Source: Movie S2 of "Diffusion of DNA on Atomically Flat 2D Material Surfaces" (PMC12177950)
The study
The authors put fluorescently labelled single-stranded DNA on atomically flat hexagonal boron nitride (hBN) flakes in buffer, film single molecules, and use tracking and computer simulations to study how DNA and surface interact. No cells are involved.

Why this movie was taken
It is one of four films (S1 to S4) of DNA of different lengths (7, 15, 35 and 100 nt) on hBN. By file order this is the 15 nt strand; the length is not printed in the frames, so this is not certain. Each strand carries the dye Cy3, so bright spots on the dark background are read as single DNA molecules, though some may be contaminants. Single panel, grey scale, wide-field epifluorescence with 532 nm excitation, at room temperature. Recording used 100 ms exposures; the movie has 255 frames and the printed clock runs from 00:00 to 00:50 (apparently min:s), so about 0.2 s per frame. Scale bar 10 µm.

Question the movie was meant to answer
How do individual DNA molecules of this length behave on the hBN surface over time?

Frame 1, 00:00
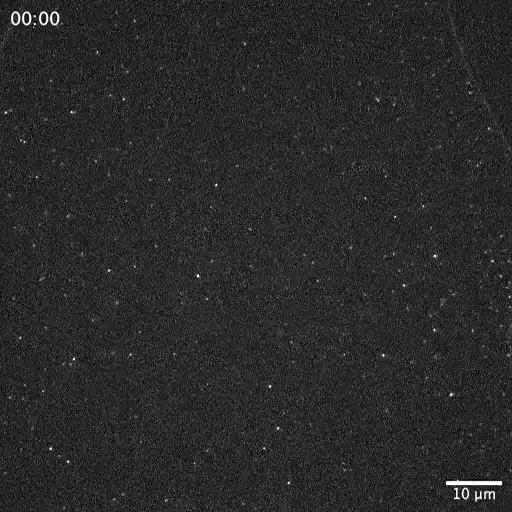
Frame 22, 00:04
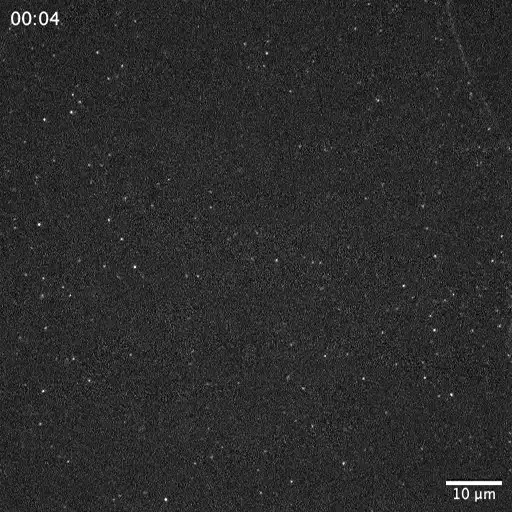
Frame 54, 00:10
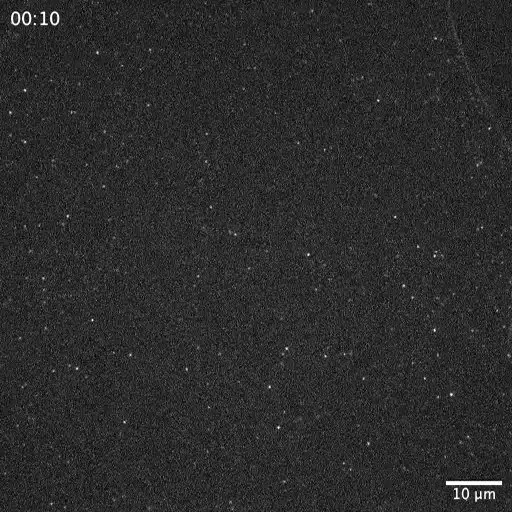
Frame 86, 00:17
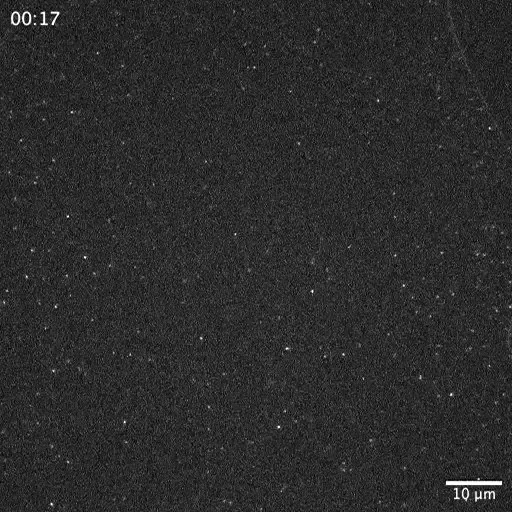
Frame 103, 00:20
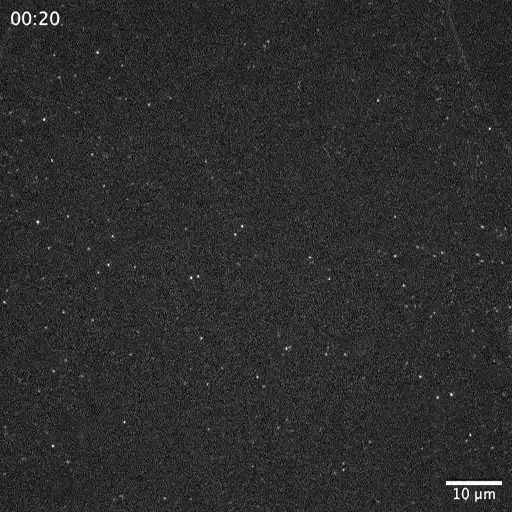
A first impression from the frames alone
Sliding directions cluster about 60° apart. Many strands stay on straight lines, and the summary finds their directions clustered about 60° apart. Crystal axes of hBN have this symmetry, so atomic steps or line defects could act as tracks for DNA. The film has no topography, and the direction statistics come from limited tracks.

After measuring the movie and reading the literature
Some DNA shuttles along crystal-aligned lines
In this film a minority of short DNA strands (99 of 1099 tracks) move back and forth along straight lines, and at 51 of 71 places these lines follow the crystal axes of the boron nitride flake, much as the source paper already describes.

The claim that the lines are atomic steps could not be tested: it needs topography of the filmed flake, and none is available. The claim that directions lie 60 degrees apart passed only in part. What is secure is narrower.

Most strands in this film are stuck or wander in small patches. A minority, 99 of 1099 tracks away from the flake edge, run back and forth on narrow straight lines; about 32 would arise by chance. 'Many strands' is therefore too strong. Typical lines are about 1.3 um long. The motion reverses constantly, so it is one-dimensional diffusion and not one-way sliding.

Counting each place once, 51 of 71 sites point along the 30-degree axes given by the flake's own straight edge, against half by chance (p = 0.0001), and this holds in left and right halves and with coarser merging of neighbours. Within these axes, 39 of 71 sites favour the family 60 degrees apart that contains the edge direction. That preference fades to p = 0.079 when neighbours are merged coarsely, and is missing on the right half. So the directions are better described as lattice axes every 30 degrees, one family perhaps favoured.

Controls support a real surface effect. Broad elongated tracks show no order; artificial line walkers at random angles gain none; there is no pixel-axis signal. At the 19 revisited sites the angle is kept. Against it, a first loose selection found nothing, and the narrow width limit was set afterwards. Repeats are modest: the 35 nt film agrees with its own edges (p = 0.013, lost with the coarsest merging), 7 nt is borderline (p = 0.065), and 100 nt is negative with 20 sites.

The cause is inference. The paper's AFM shows steps at 30-degree angles on two flakes, and its simulation moves a strand along a step with 15-fold preference, so steps or step-bounded strips are the best reading. Wrinkles and other line defects are not excluded.

The source paper already reports boundaries parallel to lattice axes, draws those axes, shows a linear trajectory and names step edges. It is the nearest known work. It gives no direction count for line tracks and none for the 15 nt film, which is all that is added here. Passages read in three other papers do not report it. I score this as a moderate quantitative confirmation of a published effect.

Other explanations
1. Chance elongation of 2D walks: gives about 32 of 99 line tracks, but not the angular order or the agreeing revisits. About 0.05 for the order.
2. Pixel grid, compression or tracker bias: horizontal is the largest single group here, which favours it, but 56 and 116 degrees are not pixel axes, the 0/90 test gives p = 0.57 and synthetic walkers show none. About 0.03.
3. Stage drift or flow: many spots stay immobile while others reverse along different axes. Below 0.01.
4. Static flake outline tracked as lines: true for most line tracks in the 7 nt film before masking (287 to 55), but only 2 of 101 in this film.
5. A few long features counted several times: coarser merging removes much of the 60-degree order but not the 30-degree order. A real limit on the '60 degree' wording, about 0.45 that the family preference is local.
6. Wrinkles, cracks, grain boundaries or other line defects instead of steps: cannot be separated without topography. About 0.25.
7. Channelling by flat, defect-free lattice: broad 2D tracks show no preferred direction and the paper's flat-surface simulation gives free 2D diffusion. About 0.03.

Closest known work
PMC12177950 (source, opened): nearest. Same: straight lattice-parallel boundaries, linear trajectories, step-edge explanation. Left as new: only the count and controlled direction statistics of line tracks in the (probably) 15 nt film, and a possible preference for one 60-degree family.
PMC13195644 (opened, passages): fluorophore-ssDNA on hBN, photophysics; no direction analysis in passages read.
PMC10533396 (opened, passages): fluorescent random walks by defect hopping on hBN in organic liquid; no crystal-aligned directions in passages read.
PMC6787186 (opened, passages): simulated ssDNA guided by an hBN stripe in graphene; engineered stripe, not native features.
PMC4542626 (abstract only, not opened): liquid crystals align in six directions on graphene and hBN; static alignment.
The graphene-step DNA simulations that the source cites were not found in the open search, so were not read.

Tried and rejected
Loose elongation cut: no significant order. Strong peaks in the other films with the first cut: largely static flake outline, masked. One-way sliding: rejected, motion reverses. Pixel locking: rejected. Slower diffusion along lines (0.07 against 0.16 um2/s here): not kept, because the groups were chosen by shape and the ratio is near 1 in the 7 nt film and about 0.8 in the 35 and 100 nt films. One molecule on a line for the full 50 s: not kept, no unbroken line track of 200 frames.

